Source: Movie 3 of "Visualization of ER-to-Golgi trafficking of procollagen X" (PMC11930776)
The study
The authors tag procollagen X, a short-chain collagen, with GFP, film it in living cultured human cells, and test which proteins its export from the endoplasmic reticulum (ER) needs.

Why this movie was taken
It is part of the comparison of procollagen X with a conventional secretory cargo. HT-1080 human sarcoma cells transiently express GFP-COL10A1 (green, procollagen X) and mCherry-α1-antitrypsin (red, the conventional cargo); overlap appears yellow. Ascorbate was added to induce procollagen transport (imaging about 40 min later, if as in the companion figure), and the Golgi region was then photobleached to make later signals easier to follow. Single merged view by confocal microscopy, one frame every 1.5 s, clock printed in the frames (0.0 to 10.5 s); zero is when the followed object was first identified, not when ascorbate was added. White arrows, added by the authors, mark that object. The Golgi and ER are not labelled in the frames. Scale bar 2 µm.

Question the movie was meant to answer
Do procollagen X and the conventional cargo travel in the same carriers or in separate ones, and how do the carriers move?

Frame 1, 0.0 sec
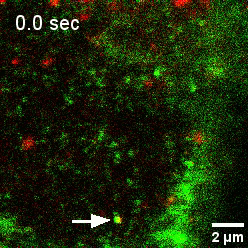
These HT-1080 cells are making two secretory proteins that must leave the ER and pass through the Golgi. α1-antitrypsin is a small globular protein that fits ordinary COPII carriers. Procollagen X assembles from three chains into a stiff rod, shorter than fibrillar procollagens but still longer than a typical COPII vesicle is wide. Ascorbate lets prolyl hydroxylase in the ER lumen modify the chains so that the triple helix is stable, which releases procollagen X for export. The experiment asks whether the two cargoes then share a carrier, and how it moves.

Export is probably under way, but much procollagen X still lies in a dense, irregular mass, with weaker signal spread through the cytoplasm. The mass is probably ER, though it is hardly enriched in α1-antitrypsin, and without an ER marker a post-ER store of procollagen X is also possible. Many small puncta carry detectable procollagen X alone, while several others are dominated by α1-antitrypsin; these could be exit sites, carriers or later compartments. The arrowed punctum, about 0.35 µm across at half its peak and so close to the resolution limit, is unusual in holding both, with the α1-antitrypsin signal about 0.1 µm to one side. That fits one carrier with both cargoes, two adjoining carriers, or a moving object whose channels were recorded at slightly different moments. A single frame shows neither its origin nor its motion; whether both signals travel together is the test.

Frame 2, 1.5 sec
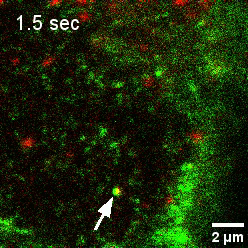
The carrier is now moving, and procollagen X and α1-antitrypsin move with it together. The arrowed punctum has left its earlier place and lies about 1.8 µm away, an average of roughly 1.2 µm/s, with both signals still present. Diffusion would rarely take an object this large so far through crowded cytoplasm in 1.5 s, and the larger α1-antitrypsin puncta nearby hardly shift, so the whole cell is not drifting. The speed suits a motor on a microtubule, probably dynein if the carrier is heading for the Golgi, but neither track nor destination is labelled.

Joint travel favours one carrier, or two firmly joined. The α1-antitrypsin signal remains on the same flank, roughly at right angles to this step. A delay between channels should separate them along the path, so that explanation weakens; uneven cargo distribution within the carrier or a fixed channel misalignment remains possible. With one step sampled, pauses would be missed.

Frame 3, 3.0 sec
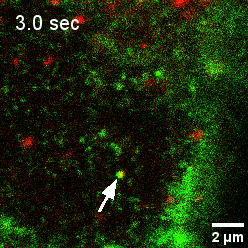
The carrier keeps travelling with both cargoes aboard, but covers less ground. The arrowed punctum advances about 1.1 µm, averaging roughly 0.7 µm/s against 1.2 before, while the nearby α1-antitrypsin puncta and the brightest procollagen X punctum hardly move. A second directed step strengthens the case for a motor on a microtubule. The lower average could reflect a slower run, a brief pause, or movement partly out of the focal plane; 1.5 s sampling cannot separate these.

Procollagen X and α1-antitrypsin stay together, and the punctum remains compact, with no visible splitting. The α1-antitrypsin signal keeps to the same flank, again nearly at right angles to the path, and its offset does not visibly shrink with the slower step. This further weakens a delay between channels, but uneven packing, two joined carriers and fixed misalignment all remain possible. The carrier is not heading into the dense procollagen X mass, though without a Golgi marker its destination stays unknown.

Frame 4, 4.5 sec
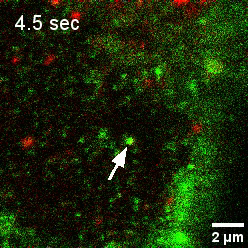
The carrier speeds up again and makes its longest step so far, about 2.2 µm, averaging roughly 1.5 µm/s. Its earlier site is now empty, and neighbouring puncta shift by no more than about half a micrometre, so the cell's own movement cannot explain this step. The drop in speed over the previous interval was therefore temporary. Fast and slower stretches are typical of motor-driven cargo on microtubules, where motors pause, detach or meet obstacles, though here neither motor nor track is visible.

The cargo balance in the carrier changes in this interval: its α1-antitrypsin signal falls by about 40%, while procollagen X stays nearly as bright as before. A simple loss of focus should dim both, and α1-antitrypsin puncta elsewhere do not fall together, so general bleaching does not explain the drop. Part of the α1-antitrypsin may have left the carrier, or a joined α1-antitrypsin carrier may have detached or tilted out of the plane. Even so, no detached punctum appears beside it or at the site it left, procollagen X is partly clipped at its brightest core, and the faint signal is noisy, so partial loss is a possibility rather than an observation. The remaining α1-antitrypsin still moves with procollagen X on its usual flank. The fastest step brings no wider offset, which again argues against a channel delay.

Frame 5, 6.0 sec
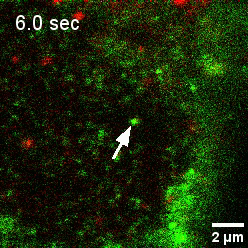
The carrier slows again without stopping, advancing about 1.3 µm, or roughly 0.85 µm/s on average. It has now made four successive steps totalling about 6 µm in 6 s, while most nearby α1-antitrypsin puncta shift by only a few tenths of a micrometre. Such persistence with uneven speed fits a motor working along a microtubule; the slower average could hide a brief pause or travel out of the focal plane.

α1-antitrypsin in the carrier stays low, at less than half its starting level, but it still exceeds the trace seen in neighbouring procollagen X puncta, so loss is not complete. Procollagen X dims only by about a tenth. A focus change may add to the α1-antitrypsin drop, but the loss is too unequal for focus alone to explain easily, so partial separation of the two cargoes remains open.

The α1-antitrypsin punctum beyond the top of the dense procollagen X mass, which moved about 0.4 µm in the previous interval, now fades to roughly a third, so it has probably begun to move away or leave focus. At the mass's lower edge a compact procollagen X punctum appears; it could be a carrier leaving the mass or one coming into focus. The followed carrier moves farther from the mass, and no connection is visible between them.

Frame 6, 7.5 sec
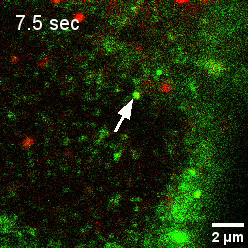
The carrier picks up pace again, advancing about 1.6 µm (roughly 1.1 µm/s on average), which brings its run to nearly 8 µm in 7.5 s. It continues in a consistent overall direction, while a procollagen X punctum ahead of it and most α1-antitrypsin puncta barely shift, so sustained motor transport along a microtubule remains the best explanation.

α1-antitrypsin is clearer in the carrier again, on its usual flank, but recovers only to about two-thirds of its early level, while procollagen X changes little. Some of the dip at 6.0 s was therefore probably focus or noise, since bleaching cannot reverse. Partial loss of α1-antitrypsin since 3.0 s is not excluded, and neither are two attached carriers. The cargoes that remain still travel together.

A second punctum holding both cargoes now appears at the edge of the dense procollagen X mass, with an α1-antitrypsin share like that of the followed carrier. It shows that a shared punctum is not unique to the arrowed object, although one frame cannot tell an exit site from a carrier. Separately, a bright α1-antitrypsin punctum lies about 2 µm from the followed carrier, and the fading one near the mass is no longer visible. They could be one carrier that crossed about 3 µm, but identity is uncertain; nothing shows either leaving the followed carrier.

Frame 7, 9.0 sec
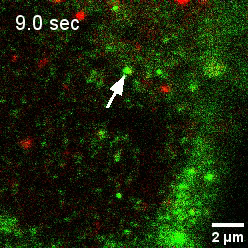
The carrier sustains its run, advancing another 1.6 µm or so at about 1.1 µm/s, matching the previous interval, but its course bends by about 25°. It has now covered nearly 9.5 µm in 9 s with no full stop in any sampled interval, which fits processive motor transport along a curved microtubule, or a switch to a crossing one. It passes the stationary procollagen X punctum about 2 µm to one side and leaves the nearby α1-antitrypsin punctum behind, so neither was its destination and no fusion occurs.

Procollagen X remains bright in the carrier, while α1-antitrypsin falls back to roughly half its early level. It is still more than procollagen X-only puncta show and keeps its usual flank, so joint transport continues with a changed cargo balance; partial loss, uneven packing, paired carriers and fixed misalignment are still unresolved.

The shared punctum at the edge of the dense mass is gone from its earlier site, and one equally bright in procollagen X lies about 1.3 µm away with little α1-antitrypsin. If they are the same, it is a mobile carrier rather than a fixed exit site, but the changed cargo balance makes identity uncertain. A compact procollagen X punctum without clear α1-antitrypsin also appears about 0.3 µm from where the followed carrier was at 1.5 s, perhaps a second carrier near the same track.

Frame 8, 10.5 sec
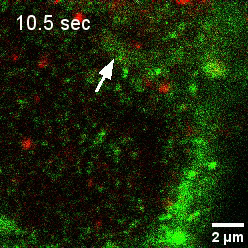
The carrier is no longer identifiable as a compact punctum carrying procollagen X and α1-antitrypsin. The authors' arrow, advanced about 1.2 µm, now points to a small diffuse patch about 0.9 µm beyond the carrier's last site. Procollagen X there is nearly twice as bright as a moment before, and α1-antitrypsin rises too, so something has newly arrived rather than the arrow marking old background. The carrier may have reached the photobleached Golgi and fused, its cargo spreading into a larger compartment. However, the Golgi is unlabelled, and in the authors' companion movie with a Golgi marker a carrier lingers as a compact spot at the Golgi edge for several seconds before it fades.

Another reading is as plausible. A compact procollagen X punctum lies within about 0.1 µm of the carrier's last site, with a little over half its procollagen X signal and no α1-antitrypsin beyond the trace in other procollagen X puncta. It could be the stalled carrier partly out of focus, a remnant after part of the cargo moved on, or an unrelated object. Neighbouring α1-antitrypsin puncta stay in place and visible, so a large focus shift of the whole field is unlikely.

With no later frame, delivery remains possible rather than shown. The run of about 9.5 µm up to 9.0 s still supports joint, motor-driven transport of both cargoes, for this one carrier.

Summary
Procollagen X and α1-antitrypsin are both made in the ER and must pass through the Golgi before secretion. Ascorbate supports proline hydroxylation, which stabilises the procollagen triple helix for export. Throughout the movie much procollagen X stays in a dense mass, probably ER. At 0.0 s one punctum, close to the resolution limit in size, holds both cargoes. It runs on a gently curving course, covering about 6 µm by 6.0 s, 8 µm by 7.5 s and 9.5 µm by 9.0 s, with a bend of about 25° in the last measured step. Its average speed varies between 0.7 and 1.5 µm/s per interval, while most neighbouring puncta barely shift. That persistence fits a microtubule motor, probably dynein if the carrier is heading for the Golgi, though neither motor nor track is labelled. In other work, ER-to-Golgi carriers move at 0.2–3.1 µm/s and depend on dynein and kinesin (PMC4021352). α1-antitrypsin in the carrier drops by about 40% between 3.0 and 4.5 s, recovers only in part at 7.5 s and is about half its early level at 9.0 s, while procollagen X stays nearly constant, so partial loss cannot be excluded. By 10.5 s the compact two-cargo carrier is no longer identifiable. A small diffuse patch has newly brightened at the arrow, and a dimmer procollagen X punctum lies where the carrier was. Golgi fusion is possible, but a stalled or defocused carrier fits too.

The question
The movie answers partly. For the followed carrier, procollagen X and α1-antitrypsin travel together: both are detectable in every frame from 0.0 to 9.0 s, strongly up to 3.0 s and with less α1-antitrypsin afterwards. Joint travel over about 9.5 µm makes chance overlap very unlikely, although two joined carriers remain possible. Movement is directed and fast, about 1 µm/s on average, with uneven speed and no full stop in any sampled interval. One tracked carrier cannot show how common sharing is; a second punctum holds both cargoes at 7.5 s, but many show mainly one. The carrier's ER origin was not filmed, and Golgi delivery at 10.5 s is not shown.

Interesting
1. α1-antitrypsin keeps to one flank of the carrier, about 0.1 µm from the procollagen X centre. Cargoes may occupy separate subdomains, or two carriers may be tethered. Confidence is low: two other objects with both cargoes show a smaller offset toward the same side, so fixed channel misalignment probably explains part of it. Bead calibration, swapped tags and super-resolution or correlative electron microscopy would test this.

2. Cargo balance may change during transport. The followed carrier loses about half its α1-antitrypsin signal without a matching fall in procollagen X. A second punctum with both cargoes, at the edge of the dense mass at 7.5 s, is followed by similar procollagen X puncta with little α1-antitrypsin about 1.3 µm away at 9.0 s and 2 µm away at 10.5 s. Sorting or splitting of carriers is one reading; noise, clipped procollagen X signal and mistaken identity between frames are others. Confidence is low. Faster volumetric imaging with unclipped signals and swapped tags, measuring cargo ratios in many carriers, would help.

3. A broad patch containing both cargoes stays nearly fixed from 0.0 to 10.5 s, well away from the carrier's route. It could be an exit-site cluster, intermediate compartment or Golgi element. Its persistence is clear, but its identity is a guess. Sec16, ERGIC-53 and Golgi markers would distinguish these.

